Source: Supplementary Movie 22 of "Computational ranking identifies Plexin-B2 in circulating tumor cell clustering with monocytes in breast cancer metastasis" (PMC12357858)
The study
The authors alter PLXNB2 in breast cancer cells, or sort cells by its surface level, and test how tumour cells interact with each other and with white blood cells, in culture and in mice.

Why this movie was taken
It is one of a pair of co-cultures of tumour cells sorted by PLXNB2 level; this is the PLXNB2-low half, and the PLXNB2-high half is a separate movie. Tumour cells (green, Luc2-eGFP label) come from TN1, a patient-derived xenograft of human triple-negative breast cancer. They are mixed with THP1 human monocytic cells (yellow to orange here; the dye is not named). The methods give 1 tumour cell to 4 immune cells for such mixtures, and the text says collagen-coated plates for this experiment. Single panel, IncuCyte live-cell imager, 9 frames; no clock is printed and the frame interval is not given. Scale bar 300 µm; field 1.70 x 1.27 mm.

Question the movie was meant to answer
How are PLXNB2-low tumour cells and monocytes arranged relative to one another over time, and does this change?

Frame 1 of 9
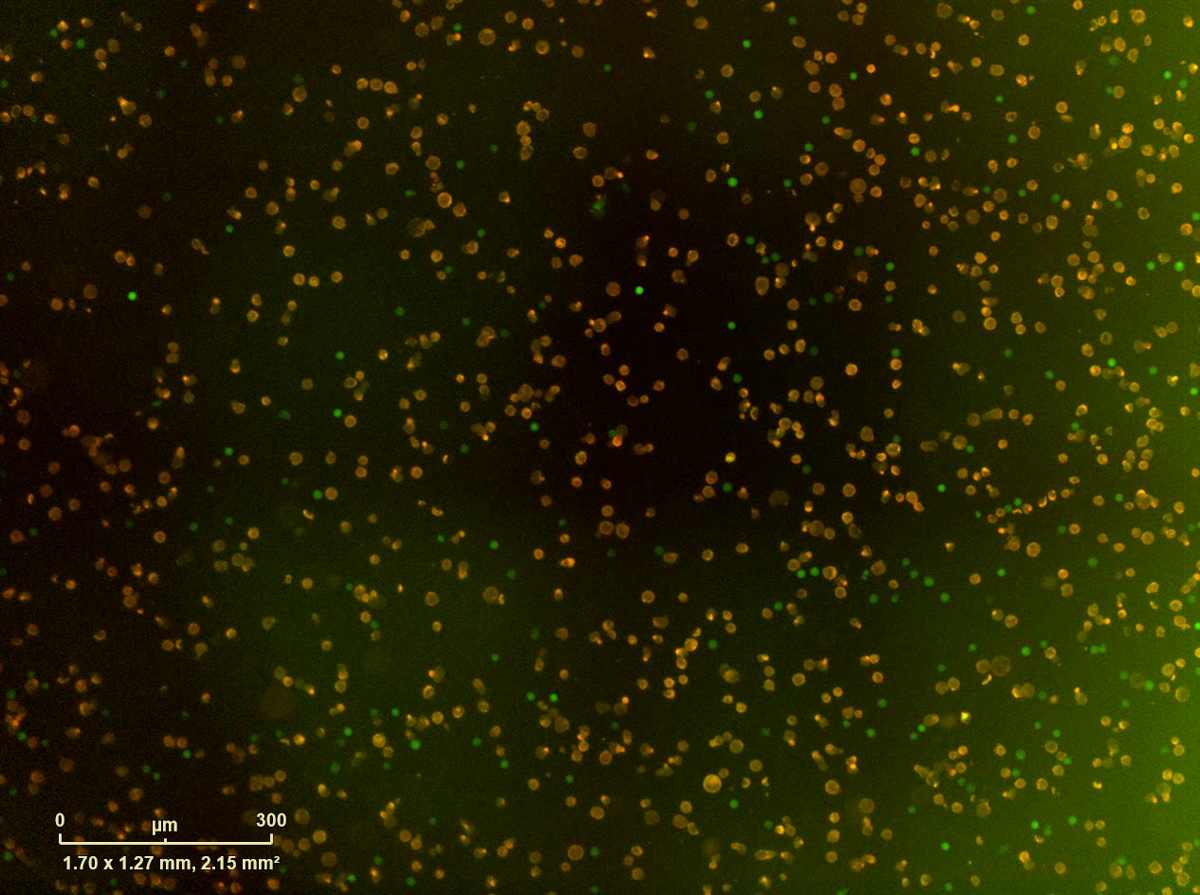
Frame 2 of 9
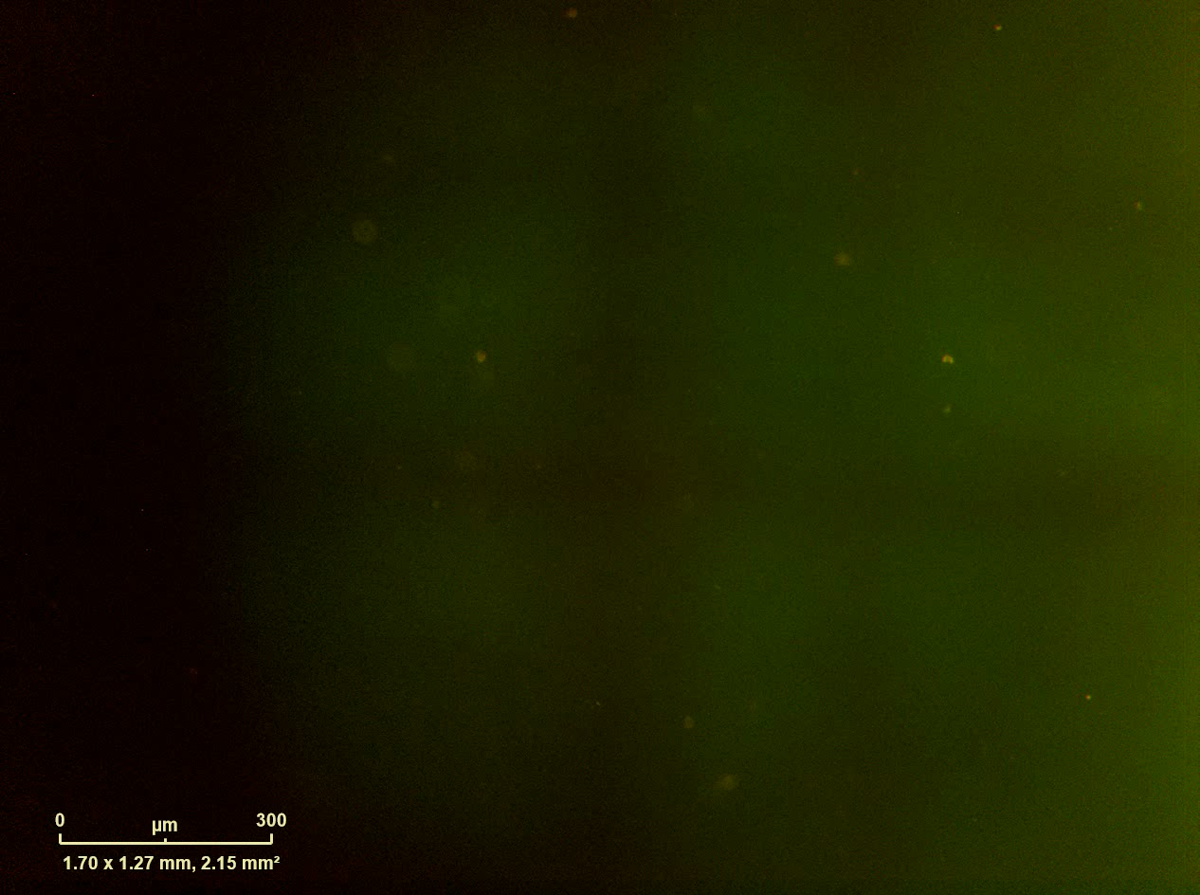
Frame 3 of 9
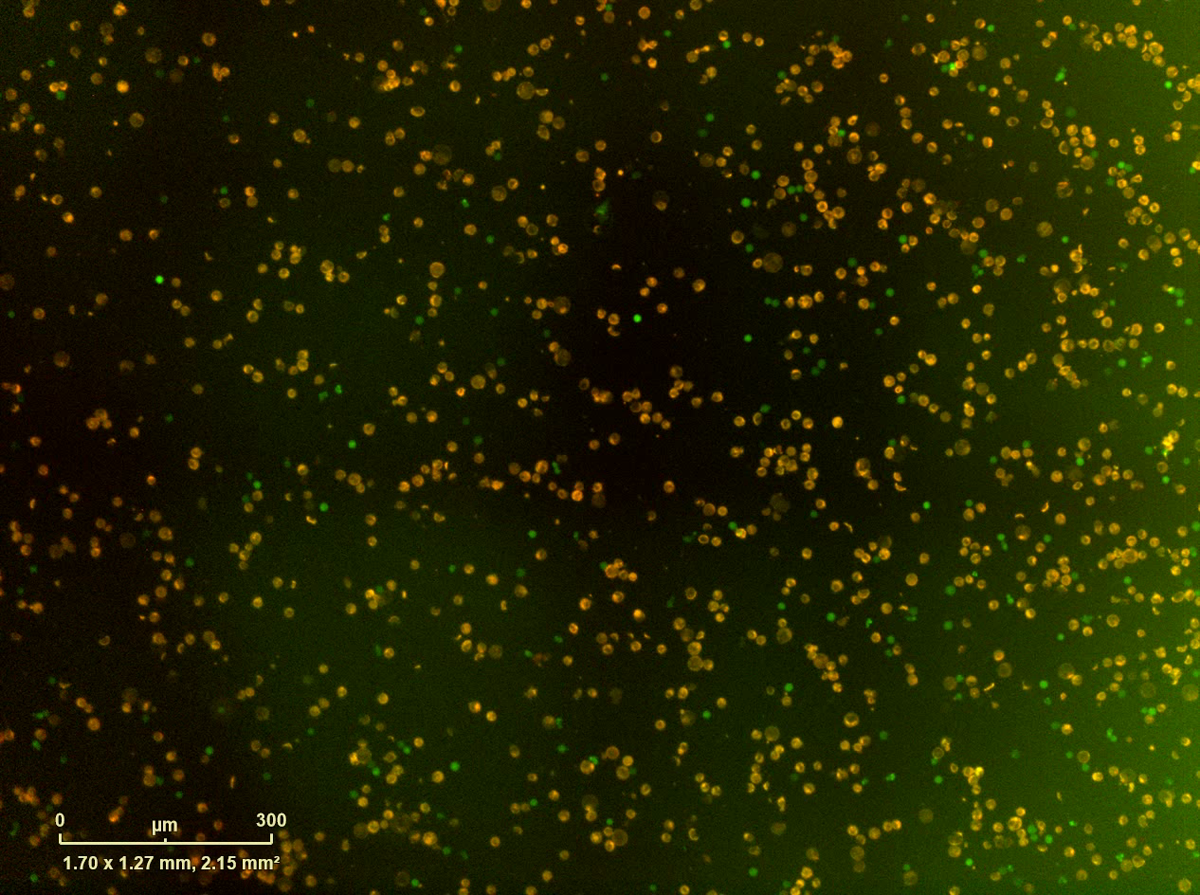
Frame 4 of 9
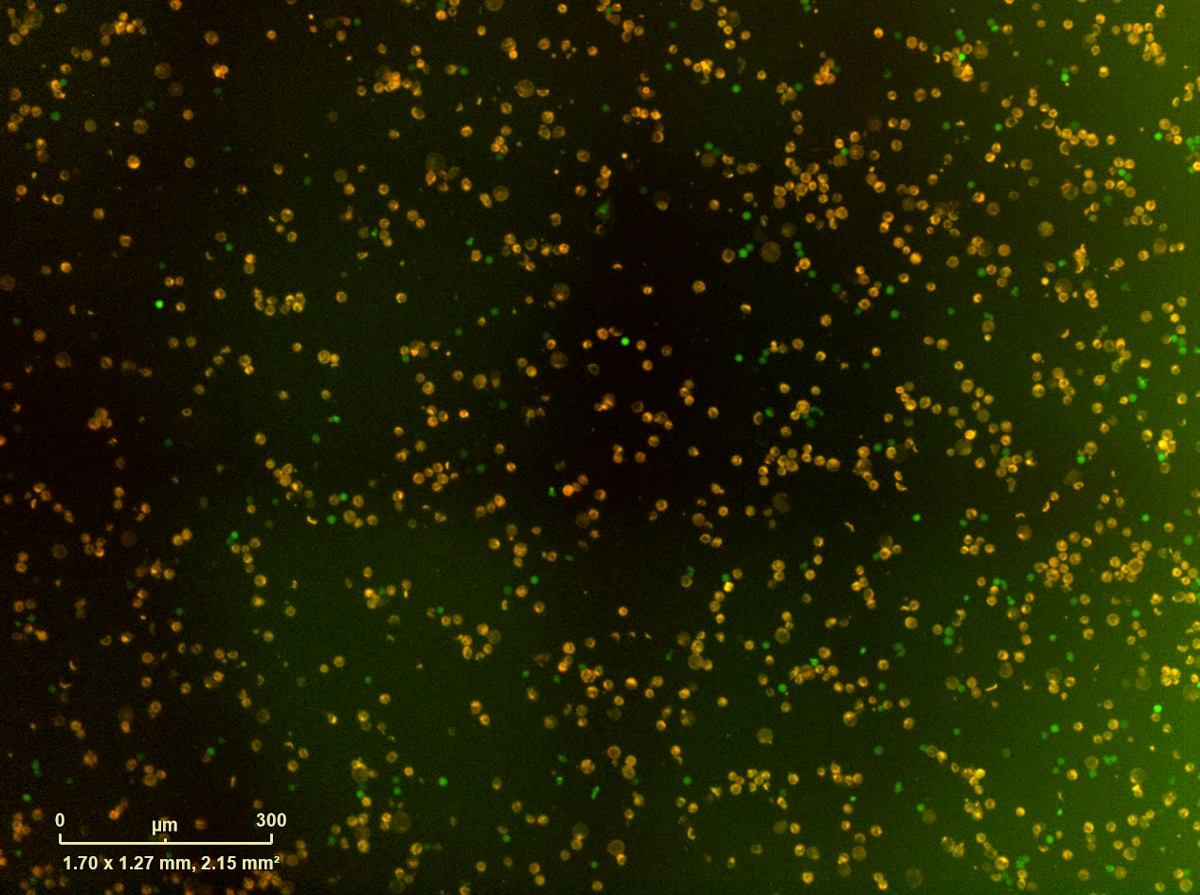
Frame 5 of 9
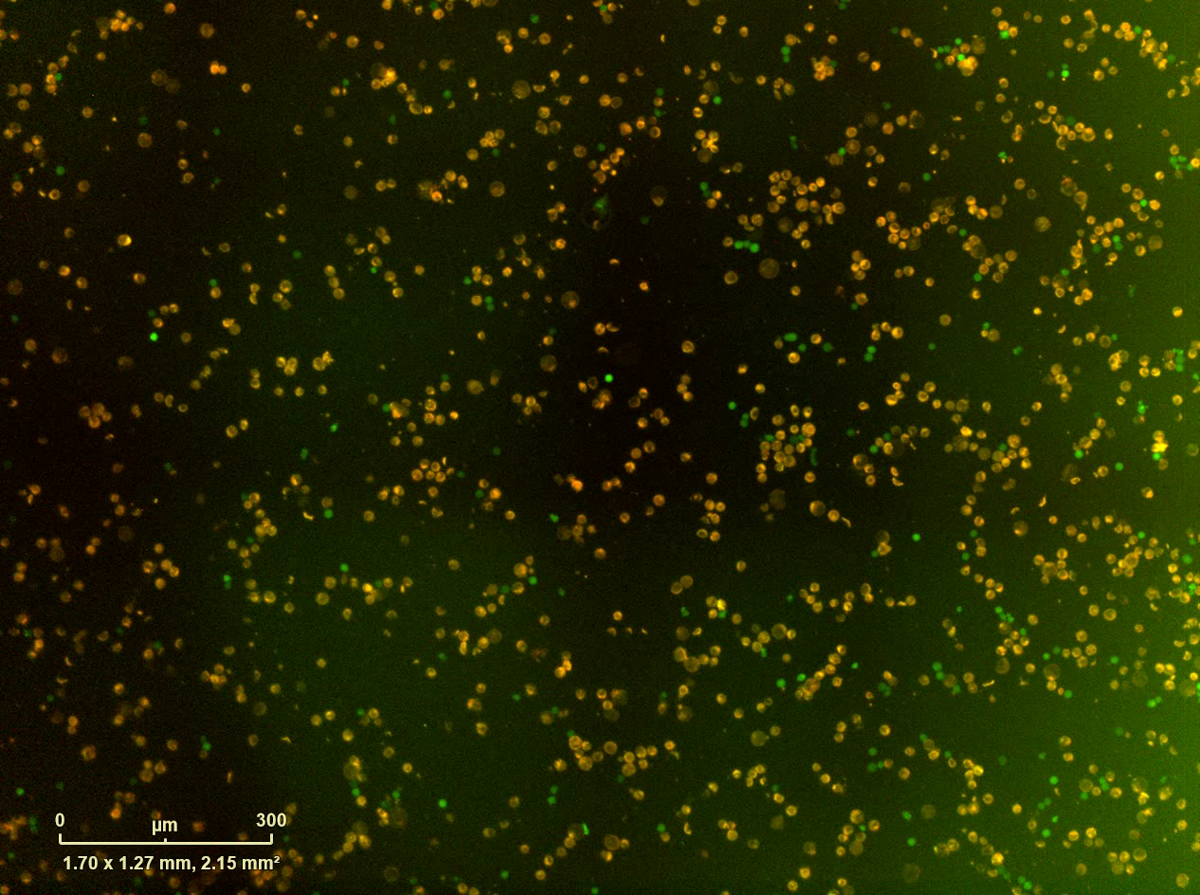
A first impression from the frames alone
A fixed eGFP-positive cell grows a thin closed rim around a dark space holding a dye-positive fragment. Seen: nearly every other tumour cell is round and many drift, but this one stays put. It is a wedge-shaped patch in frames 1 and 3. From about frame 4 a thin eGFP outline extends from it and encloses a dark area several times a tumour cell's size, with a small dye-positive object inside by frames 6-8. Inference: this could be a ballooning membrane on a dying cell, a large vacuole, a thin spread lamella, or a tumour cell enclosing monocyte material. Known: ballooning blebs usually form during lytic death and would soon lose cytosolic eGFP, yet the patch stays eGFP-positive through frame 8. Slow enclosure or spreading therefore deserves a check, though it is one cell.

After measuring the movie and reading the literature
One tumour cell beside a hollow ring
In one movie, one green tumour-derived cell sits at the edge of a faint hollow ring about 40 micrometres wide that holds a speck of monocyte-coloured material and becomes clearer over time in the green channel; what the ring is cannot be told from this movie.

What decides the matter, phase contrast, a viability dye and a z-stack, is missing from this movie, so the identity of the structure is untested. The count is one cell, in one of five movies.

In this PLXNB2-low co-culture most tumour cells are round. One irregular green body near (600,205) stays attached, drifting only about 10 µm after stage correction. Beside it lies a faint, nearly closed ring with a small monocyte-coloured fragment inside its lower edge.

The ring is real: it is present in 6 of 6 usable frames from 3 to 8, in both colour channels, and absent in frame 1. Its green contrast rises from 2.4 to 9.7 grey levels, against 1.0 for the same fit in frame 1. Other measures are less tidy: red contrast peaks at frame 6 and then falls, and the green rim-minus-outside value drops in frame 8. The first reader's timing needs correcting. Ring and fragment are both present by frame 3; frame 2 is out of focus, so how they formed, and in what order, was not recorded. Fitted diameter is about 34-48 µm throughout, so growth is not established. Frame 9 duplicates frame 8.

The green body keeps its eGFP, which argues against a burst cell. The inside of the ring starts slightly brighter than the surroundings and ends close to background. This suits a fluid-filled compartment, or a sheet that thins as its edge thickens. I put a giant vacuole or long-lived blister at 40% and a spread cell with a bright edge at 25%. A vacuole around engulfed monocyte material (15%) and a monocyte ghost or debris alongside (15%) stay open. Joint appearance of ring and fragment favours enclosure a little, but fragments and swollen monocytes are common in the well, and the rim's colour lies between tumour and monocyte colours.

None of Movies 21, 20, 19 or 2 showed a similar ring (0 of 4), though my detector confuses rings with crowded cells. One cell permits no link to PLXNB2.

The paper uses this experiment for cluster size and number. Fig. 5j shows no such cell and Supplementary Fig. S8h is plots only; the passages I read do not discuss one. The nearest opened paper, PMC10669708, shows large persistent vacuoles in breast cancer cells that engulf neighbours; PMC8325834 shows tumour cells taking up leukocytes. This is at most one more example of a known kind.

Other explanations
1. Attached tumour cell spreading a thin sheet with a brighter edge on collagen, 25%. For: collagen plates for this experiment, patch area grows, early interior signal. Against: the interior falls towards background as the green edge brightens, and the body sits at the rim.
2. Enclosed monocyte remnant in a vacuole of the tumour cell, 15%. For: ring and fragment first appear in the same interval and the fragment stays inside. Against: dye crescents and fragments are common in the well, so overlap by chance is easy; containment is untested.
3. Swollen monocyte ghost or plate debris against a tumour cell, 15%. For: pale swollen THP1 with off-centre bright bodies are common; the rim is visible in red and redder than the green body. Against: those examples look smaller and filled, and the rim is greener than THP1.
4. Focus or display artefact alone, 5%. Frame 2 is defocused, but frames 3-8 show the ring in both channels while surrounding cells look sharp. Small focus changes could still contribute to the contrast rise; the dot test of focus was contaminated.

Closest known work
Nearest: PMC10669708 (passages opened). Doxorubicin-treated MCF7 breast cancer cells engulf neighbours, and a large, apparently empty vacuole persists for hours in a surviving cell. Same: breast cancer cell with a large hollow compartment. Differs: homotypic, drug-induced senescence, containment shown by 3D imaging. Left as new here: one unproven example in a patient-derived cell beside monocytes.
PMC8325834 (passages opened): cancer and normal cells engulf dye-labelled blood leukocytes (about 1-8%), dead ones preferentially, with ring-like protein outlines. Differs: other cell types, engulfment imaged in z.
PMC10907354 (entosis review, abstract only): crescent nucleus around a large vacuole.
PMC4329815 (abstract only): enlarged macropinosome-derived vacuoles in methuosis.
PMC9632905 (abstract only): engulfment by senescent tumour cells.

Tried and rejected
A first ring score and a fit with a 10 px minimum radius locked onto the bright patch or small radii and were discarded. In both, many random positions scored higher than the target, because ordinary cells make strong edges; no false-positive rate was obtained for the final ellipse fit beyond frame 1. The circle fit failed in frame 7 and there put the interior below outside in both channels; the ellipse fit does not support a darker-than-background interior. Its outline sits slightly inside the visible rim in frames 7-8, so late diameter may be underestimated. The first wide detector run returned nothing and was rerun smaller. Dot size as a focus measure was contaminated in frames 1 and 3 by a neighbouring monocyte.

